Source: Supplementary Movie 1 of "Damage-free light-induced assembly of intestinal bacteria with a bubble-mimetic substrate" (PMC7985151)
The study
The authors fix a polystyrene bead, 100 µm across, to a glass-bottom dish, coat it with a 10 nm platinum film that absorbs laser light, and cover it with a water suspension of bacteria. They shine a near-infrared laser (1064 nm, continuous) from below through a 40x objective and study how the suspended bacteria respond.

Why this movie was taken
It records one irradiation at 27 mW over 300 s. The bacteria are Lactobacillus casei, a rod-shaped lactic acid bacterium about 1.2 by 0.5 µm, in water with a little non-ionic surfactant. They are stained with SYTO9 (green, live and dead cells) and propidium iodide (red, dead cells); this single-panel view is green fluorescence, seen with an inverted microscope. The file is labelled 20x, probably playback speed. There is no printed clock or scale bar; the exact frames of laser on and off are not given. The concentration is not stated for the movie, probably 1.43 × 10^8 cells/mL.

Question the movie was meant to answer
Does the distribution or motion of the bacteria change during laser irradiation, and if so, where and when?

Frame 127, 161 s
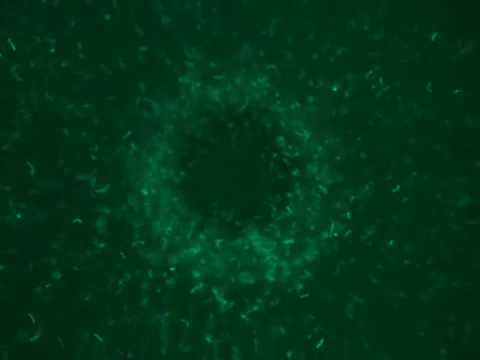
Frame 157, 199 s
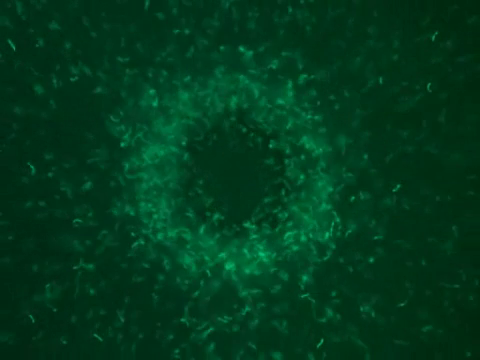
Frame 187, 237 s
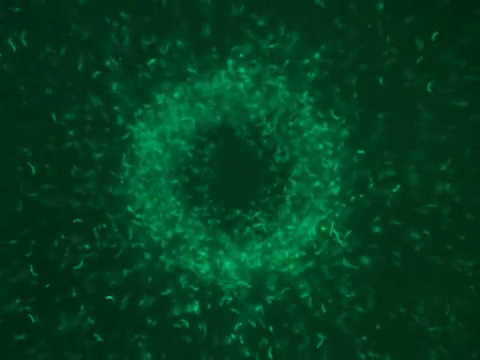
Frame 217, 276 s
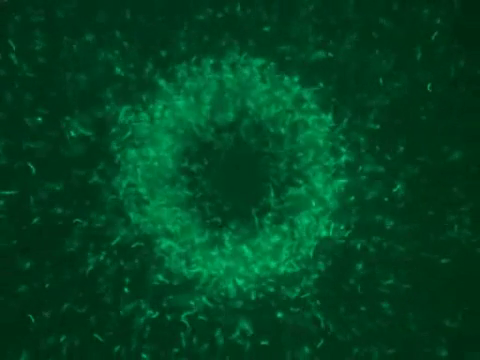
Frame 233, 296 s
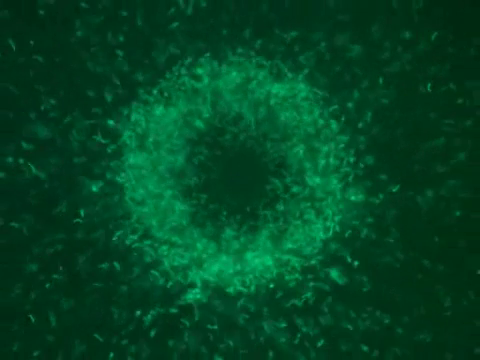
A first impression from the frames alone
Cells invade the gap under the bead as a slow front, and the clear centre shrinks but stays far taller than a cell. Seen: the cell-free core narrows from roughly 80 µm across near 162 s to roughly 50 to 60 µm by 237 to 296 s (by eye, scaled to the 100 µm bead). Sharp rods and chains appear progressively farther in. So the centre is not simply static, as the notes imply. For a 50 µm radius sphere touching the glass, these edges correspond to gap heights of roughly 20 µm falling to about 7 to 9 µm (geometry). Even the last value far exceeds a 0.5 µm rod width, so steric exclusion of single rods does not explain the edge. Inference: stagnant water that cells enter only by crowding or diffusion, thermophoresis out of the hottest gap, or hidden vapour or rising water could set the front. Poor optical access under the bead could also hide cells.

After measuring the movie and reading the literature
Bacteria creep under the bead, then nearly stop
In one movie, bacteria swept towards a laser-heated bead slowly fill the still water beneath it and almost stop about 20 µm from its centre; what stops them was not tested.

The cause of the stop is untested: no z-stack, no silane-free beads, and one movie of one bead.

When the bead's platinum cap is heated, convection carries Lactobacillus inward and the cells collect as a ring at the bead's foot. The first reader noticed that the clear centre is not static. That is right: the hole shrinks and cells get well under the bead. The sizes and timing need correcting. Using the printed scale bars, the radius where sharp objects cover 5% of pixels falls from about 40 µm at 100 s to 23.5 µm at 162 s and 20 µm at 200 s, then stays at 19-20 µm. Most of the advance precedes the flagged window. The stop is not complete: at lower thresholds the front creeps a further 2-3 µm after 200 s. Relative radii also shrink, so this is not merely a brighter ring. Pasted rods are detected 174 of 176 times. For an ideal sphere the final gap is 3.5-4 µm, not 7-9 µm: several rod widths, but less than the 5.6 µm median object length.

How do cells enter? Outside the ring they stream inward at about 2 µm/s; under the bead the mean motion is 0.2 µm/s or less amid strong random motion. Diffusion plus weak drift is a plausible account, although my simple diffusion model fitted poorly. It agrees with the paper's view that a stagnant area fills and saturates.

Why do they nearly stop? Occupancy is flat and then drops, which looks like a boundary. A faint rim precedes the front and lies within 1 µm of the final edge in 7 of 8 sectors, but its steepest rise is inside that edge in 8 of 8, and cells already there may form it. A small circle is clear under about 7 of 10 beads before irradiation, which suggests an attachment foot. Yet circle and hole agree in only 2 of 5 polystyrene beads and disagree in 2, and L. casei holes are larger than the circle in 3 of 3 compared. A foot is therefore a candidate (0.35), about level with steric slowing of chains (0.3); unfinished filling and trapped air remain.

Thermophoresis is unlikely, since the simulated gap is the cool side, but no temperature was measured. The core is visible in the paper's figures and was not discussed in the text. The result is mostly ordinary: slow filling of a still wedge, now with a time course.

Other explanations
1. Steric slowing of chains in the narrowing gap (0.3). FOR: median object length 5.6 µm exceeds the 3.5-4 µm gap; holes for chains are larger than the circles. AGAINST: chains can lie flat; at 47 mW 1 µm spheres also stop at r about 14-15 µm, short of their ideal-sphere limit of about 10 µm.
2. Filling not finished (0.15). FOR: low-threshold fronts still creep and tracks still drift inward late; the model misfit is the same for walls at 8-18 µm, so kinetics locate no wall. AGAINST: the 5% front is flat from about 220 s while the ring brightens.
3. Trapped air or vapour in the gap (0.1). No growing bubble is seen; an air pocket is not excluded.
4. Thermophoresis out of the gap (0.05). The heat source is the bead's top and the modelled gap is the cool side; a core is present at 5 of 5 powers with no clear trend by eye. No temperature was measured.
5. Hidden cells (0.05). Sharp rods are seen up to the edge; no z-stack.

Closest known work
Nearest opened: PMC7985151 (the source): same stagnant-area filling and saturation. Left as new: the radial time course of the inner front in one movie.
PMC10338034 (bubble-pen review, passages opened): particles are dragged to the contact line of a real microbubble and held there. Differs: real bubble, Marangoni and evaporative forces.
PMC9250523 and PMC9686125 (search listings only): dispersion from dead-end pores and slow diffusive colloid entry into dead ends; same kind of transport, different geometry.

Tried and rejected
Diffusion model with a wall at 8-18 µm: insensitive to wall position, best D at the end of its range. Time-reversed tracking only flips signs, so it does not test bias. Cross-correlation gives outward +0.2 µm/s at r = 16-22 µm, against inward tracks there; unresolved. A 2 px injected shift moved the drift estimate by the expected 0.78 µm/s. Six searches found no report of this front. My first draft rated the foot at 0.6; lowered after counting the panels against it.

